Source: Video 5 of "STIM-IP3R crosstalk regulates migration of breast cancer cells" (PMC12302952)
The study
The authors delete the ER calcium sensors STIM1, STIM2 or both in human breast cancer cell lines (MDA-MB-231 and its lung-metastatic derivative LM2-4), and test what this does to cell migration and to calcium release from the ER through IP3 receptors.

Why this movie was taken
It is the wild-type LM2-4 recording, to compare with STIM knockouts. Cells carry the calcium dye Cal-520 (greyscale, brighter when calcium rises), caged IP3, and the calcium buffer EGTA, which limits spread of calcium between neighbouring release sites. The bath has low calcium (70 µM) to avoid store-operated entry. A 405-nm laser pulse (1 s) frees the IP3 at 10 s (frame 500). TIRF imaging, one panel, 50 frames per second, 10 s before and 60 s after uncaging; 220 nm per pixel, field about 53 x 44 µm. The inset grey bar runs from 100 to 250; its units are not stated.

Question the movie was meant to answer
Does calcium change in a wild-type cell after IP3 is released, and if so when, where and over how large an area?

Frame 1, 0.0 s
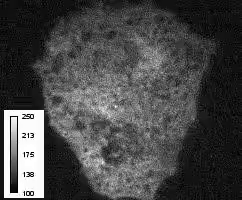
A single wild-type LM2-4 breast cancer cell sits spread on the glass, and TIRF reports calcium only in the thin layer of cytoplasm just above its attached membrane. In a resting cell, SERCA pumps hold calcium in the ER and keep cytosolic calcium near 100 nM. IP3 receptors in the ER membrane let it out once they bind IP3, and released calcium then helps open neighbouring receptors. In other cells this produces brief local puffs from receptor clusters, which can recruit one another into a cell-wide wave. Here EGTA should intercept calcium between clusters and favour separate puffs, while low bath calcium limits entry through the STIM-gated Orai channels. The coming flash therefore tests mainly ER release, with both STIM proteins present.

The cell is probably at rest, ten seconds before IP3 is freed: Cal-520 is dim to intermediate throughout the footprint, with no sharply bright release site. The broad brighter bands and darker patches probably reflect how closely the membrane lies to the glass, and organelles that exclude dye, rather than calcium differences. One frame cannot separate these, nor say whether the tiny bright speck near the middle is a calcium event, so changes from this baseline will matter.

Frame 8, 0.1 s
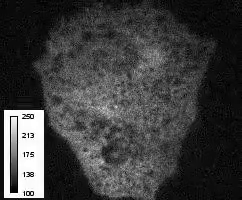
The cell remains at rest: over a tenth of a second no IP3 receptor cluster visibly opens, as expected with the IP3 still caged. Puffs recorded in other cells typically rise within tens of milliseconds, so this interval is long enough for one to appear, yet Cal-520 shows no new local brightening. The footprint looks slightly dimmer throughout, but a small, nearly uniform shift between two frames is more likely recording or compression variation than calcium being pumped away.

The brighter bands and dark patches keep their places, which fits the earlier idea that they reflect membrane contact and dye-excluding organelles, although a steady calcium difference would look the same this briefly. The central speck also persists, somewhat fainter. Because a puff can last a few hundred milliseconds, its persistence does not yet tell a fixed dye-rich spot from a fading release event.

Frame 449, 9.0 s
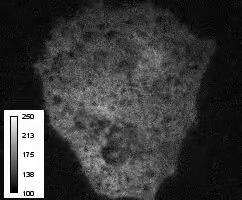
The cell stays at rest for almost the whole baseline: without freed IP3, ER leak and SERCA uptake appear balanced, and no cell-wide calcium rise develops. After the first fraction of a second, Cal-520 keeps the same level to within 2-3% for nine seconds, with a slight dimming that could be dye bleaching. No local release stands out anywhere in the footprint when the baseline is followed at roughly 0.1 s steps. Spontaneous puffs are therefore rare or absent in this cell, although a very brief or weak one could still be missed. This silence is the comparison for whatever follows the flash.

The broad bright bands persist far longer than a typical puff, which strengthens the view that they reflect membrane contact or dye distribution rather than release. The small dark patches around the large dark area rearrange slightly, probably as organelles drift near the membrane. The central speck fades within about half a second, so a fixed dye-rich spot is now less likely, leaving noise, a moving vesicle or a brief spontaneous release.

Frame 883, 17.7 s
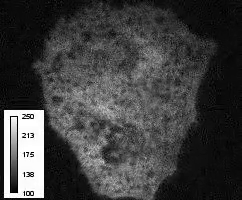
The cell answers freed IP3 within half a second: about 0.45 s into the uncaging pulse, Cal-520 brightens along a streak roughly 6 µm long near the cell's broad end, continuing from the persistent brighter band. IP3 receptors there have probably opened and let calcium out of the ER. The signal is gone 0.1 s later, then the same place fires again far more strongly at 10.8 s, more than doubling in brightness. It fires again at 12.6, 14.2, 16.6 and 17.1 s, so one anchored group of clusters probably opens, closes and recovers repeatedly. Since nothing like this occurred in the baseline, spontaneous firing is unlikely. Weaker spots flash elsewhere, including in the central bright band near 14.7 s.

The whole footprint also begins to brighten, by about 10% at 17.7 s. A small step comes with the pulse and may be partly optical, but the later steady climb probably reports slow cell-wide calcium build-up, with no travelling front. EGTA would favour this pattern by keeping clusters from igniting one another.

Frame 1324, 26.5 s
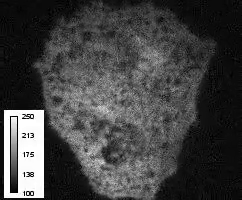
The cell is now firing puffs steadily: from 17.7 to 26.5 s at least 18 local Cal-520 rises appear, about two per second, most gone within roughly 0.1 s. The broad-end site fires again at 18.8 and 25.9 s, so its receptors recover between openings. A new site inside the opposite cell edge gives an intense patch 4-5 µm across at 25.7 s, and smaller puffs arise in the bright bands and beside the large dark area. IP3 must still be available more than 15 s after a one-second pulse. This fits the isopropylidene analogue freed from common caged IP3, which cells degrade slowly (PMC5702060), though the compound used here is not stated.

The puffs at 25.7 and 25.9 s lie about 21 µm apart but only some 0.1 s apart, too fast for an ordinary calcium wave, so they probably fired independently. Meanwhile the whole footprint keeps brightening, to about 18% above its level before the pulse. Leak and release together now probably outpace SERCA uptake. Calcium escaping from puffs may contribute, and so may release too small or scattered to see as puffs.

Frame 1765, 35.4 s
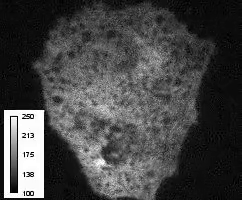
The cell reaches its most vigorous local release so far. The broad-end site fires at 28.1, 30.3, 32.6 and 34.5 s, the first three nearly tripling Cal-520 brightness over about 5 by 3.5 µm. The spacing of roughly 2.2 s suggests a recovery time, perhaps for receptors to leave an inhibited state or for nearby ER to refill. With no such event before the pulse, lingering IP3 or its analogue is the likeliest drive.

A second site wakes between the large dark area and the nearby cell edge. It flashes briefly at 31.9 and 33.2 s and several times from 34.2 to 34.9 s, then brightens at 35.2 s and is still bright at 35.4 s in a patch 2-3 µm across. Its activity has grown from single flashes to a cluster of flashes while the broad-end site keeps its own beat, so the two behave as separate units, as expected if EGTA limits recruitment. Puffs also arise in the bright bands. The footprint as a whole has climbed to about 26% above its pre-pulse brightness, without a front, so slow cell-wide build-up accompanies the puffs.

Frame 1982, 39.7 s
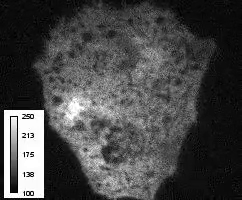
The cell fires an intense local release about 30 s after the pulse: at 39.7 s Cal-520 reaches the top of the display range in a patch 4-5 µm across, inside the cell edge. It was at its surrounding level about 0.1 s earlier, so IP3 receptors there probably opened almost together. This is the site that fired at 25.7 s, with similar brightness, though the broad-end puffs near 30 s were somewhat stronger. The size suggests a large cluster or several neighbours firing together, with diffusing calcium and dye widening the signal. Display saturation hides the true peak.

The earlier patch beside the large dark area stayed bright from 35.2 to 36.0 s, then fell within about 0.1 s. Such a flat 0.8 s plateau is long for a puff and suggests prolonged or rapidly repeated opening, while the abrupt end suggests that the receptors closed together. The edge site lies about 13 µm away and fired over 3 s later, so a travelling wave is unlikely; independent sites responding to lingering IP3 fit better. The general brightness has begun to level off, nearly 30% above its pre-pulse value.

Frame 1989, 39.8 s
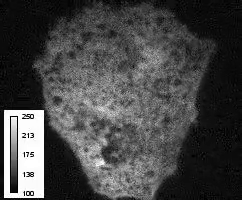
The strong release ends almost as fast as it was seen: within about 0.1 s Cal-520 at that site drops from the top of the display range to near the surrounding level. The IP3 receptors there must have largely closed, because continued opening would keep feeding the signal. SERCA is probably too slow to explain so sharp a fall; diffusion and capture of calcium by EGTA fit better.

Meanwhile a spot 2-3 µm across brightens beside the large dark area, where Cal-520 was still at its usual level at 39.7 s. It coincides with the site of the 35.4 s patch and rises far beyond that site's resting flicker, so the same group of IP3 receptors is probably firing again. Return to one fixed place suggests that the receptors are anchored there. Reaching it from the fading site, about 13 µm away, would need a wave above 100 µm/s, far faster than typical calcium waves, so independent firing is more likely.

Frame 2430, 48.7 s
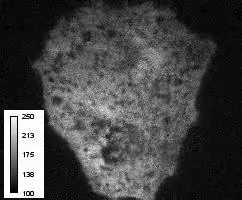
The cell keeps releasing calcium at many separate places, with about 26 local events between 39.9 and 48.7 s. In the central bright band above the large dark area, a compact Cal-520 spot about 3 µm across appears at 47.0 s, vanishes, and returns at 47.3 s, so one cluster of IP3 receptors probably opened, closed and reopened within about a quarter of a second. If the band marks close membrane contact, puffs there would also be easier for TIRF to detect, so this does not show that it holds more receptors.

A distinct spot near the opposite cell edge at 42.8 s is also a puff, and the same place fires again more weakly at 47.9 s. The site beside the large dark area fires repeatedly up to 45.3 s. The broad-end site fires at 44.0 and 46.3 s, but dimmer and more spread, as a streak about 6 µm long; perhaps fewer receptors opened, or the peak fell between sampled moments. Cell-wide brightness now holds a plateau nearly 30% above its pre-pulse level, so release and removal seem balanced again at a higher calcium level, and no wave crosses the cell.

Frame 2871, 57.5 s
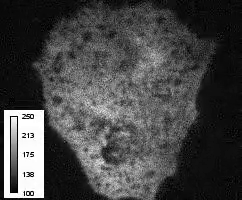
The cell is at its busiest, about 39 to 47 s after the pulse: some 37 local Cal-520 rises appear between 48.7 and 57.5 s. The broad-end site regains full strength at 53.9 and 55.4 s, flashing to nearly three times its local level over about 5 by 3.5 µm, as brightly as in the run near 30 s. IP3 or its analogue is therefore still plentiful, and ER calcium near this site cannot be severely depleted. The weaker firing in between more likely reflects chance recruitment, recovery or timing than lasting rundown.

Neighbouring stretches of the bright band behind the broad end fire separately at 52.7, 55.3 and 57.0 s. A tiny site, 1-2 µm wide, beside the large dark area toward the cell centre flashes at least four times from 53.3 to 54.7 s. A burst at one spot while its surroundings stay steady suggests a small cluster reopening without igniting its neighbours, as expected with EGTA present. The 55.3 and 55.4 s puffs are close in time and only about 8 µm apart, so local recruitment is possible there but cannot be told from coincidence. The raised cell-wide level persists, nearly flat.

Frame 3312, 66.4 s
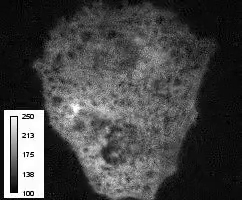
The cell still releases calcium locally about 56 s after the pulse: at 66.4 s Cal-520 forms an intense spot, 3-4 µm long, with a fainter halo, between the central bright band and the nearby cell edge. It was at its usual level about 0.1 s earlier, so a cluster of IP3 receptors there probably opened as a puff. It lies within about 1 µm of the site that fired at 25.7 and 39.7 s, so this ER region fires strongly but rarely. The halo probably marks calcium and calcium-bound dye spreading outward before EGTA captures the calcium.

Some 20 local events occur over the whole interval, fewer than in the one before. They include a patch at the margin of the narrow end at 58.0 s, elongated broad-end puffs at 58.3 and 64.1 s, and another beside the large dark area at 65.9 s. The frequency may be falling as IP3 is degraded or sites tire, but one cell over nine seconds cannot show a trend. The band that fired at 47.3 s does not brighten with the edge spot, which again fits poor recruitment between clusters.

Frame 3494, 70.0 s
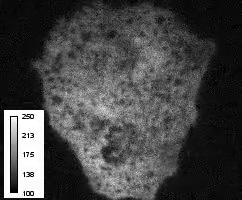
The cell keeps releasing calcium locally almost to the end of the recording: at 67.0 s, about 57 s after the pulse, Cal-520 forms a spot roughly 2 µm across between the large dark area and the cell edge. It fades about 0.1 s later, fitting a brief opening of clustered IP3 receptors, and coincides with the site that fired at 35.4 and 39.8 s. The broad-end site fires once more at 67.2 s as a spread, weaker puff, and a smaller event follows near the large dark area at 67.8 s.

The 66.4 s puff is gone before 67.0 s without recruiting its surroundings. The 67.0 s site is about 13 µm away; an ordinary wave could cover that in 0.6 s, but no front or raised trail appears between them, so independent firing remains likelier. By 70.0 s no puff is visible, yet the footprint has not returned to rest: it remains about 26% brighter than before the pulse. This wild-type cell thus answers freed IP3 on two scales, with brief puffs at recurring sites and a slow, front-free cell-wide rise that is still held when recording stops.

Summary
In this wild-type LM2-4 cell, IP3 receptors in the ER release calcium when they bind IP3, while EGTA should intercept calcium between clusters. Before the flash, Cal-520 showed no clear puff and no rise. About 0.45 s into the pulse a streak near the broad end brightened, and the same site flashed much more strongly at 10.8 s. From then on the cell fired puffs throughout, roughly 170 local rises in 60 s, most gone within about 0.1 s. The broad-end site fired about 20 times, most strongly at 10.8, 28-33 and 54-55 s, often about 2.2 s apart. Other recurring sites lay inside one cell edge (25.7, 39.7, 66.4 s), beside the large dark area (a 0.8 s plateau from 35.2 s, then 39.8, 45.3 and 67.0 s) and in the bright bands. At the same time the whole footprint brightened steadily for about 30 s, to nearly 30% above rest, and stayed there to the end. No travelling front was seen. Lingering IP3 or its analogue probably sustained both responses.

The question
Yes: calcium rises after uncaging, on two scales. Local puffs start within half a second and continue to at least 67.8 s, at a dozen or more sites; at half height they span about 2-5 µm, a small part of the footprint. A slower rise covers the whole footprint, climbing from 10 to about 40 s. Because cell-free background stays constant and the brightening is similar across the cell, it is probably calcium, although a flash effect on the dye or a shift of the cell toward the glass is not fully excluded. The 10.8, 28.1, 39.7 and 53.9 s moments show the puffs best; comparing 9.0 with 45 s shows the slow rise. The complete silence before the pulse makes spontaneous firing an unlikely explanation, but no flash without caged IP3 is shown. The paper's LM2-4 recording lacking both STIMs also shows puffs and a slow rise of about a third, so neither strictly requires STIM proteins. One cell of each kind cannot show whether STIM changes their rate or size.

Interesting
1. Release recurs at fixed sites: the edge site at 25.7, 39.7 and 66.4 s agrees to about 1 µm. Anchored receptor clusters would explain this; in other cells KRAP tethers the responsive clusters to actin beneath the membrane (PMC8302619). Confident of the recurrence, less of its cause. Test: map every puff onto tagged IP3 receptors and KRAP.

2. The slow cell-wide rise may not be just the sum of puffs. In HEK cells most IP3-evoked release during global signals is diffuse, and puffs stop as the ER partly empties (PMC7253181). Here puffs continue through the plateau, so the ER near them probably keeps enough calcium. Entry from the 70 µM bath could also contribute. Moderately sure. Test: zero bath calcium, IP3 receptor block, and an ER calcium sensor.

3. The broad-end site often refires after about 2.2 s, suggesting a recovery time set by receptor inhibition or local ER refilling. Low confidence, since other intervals vary. Test: compare intervals with SERCA slowed and with different IP3 doses.

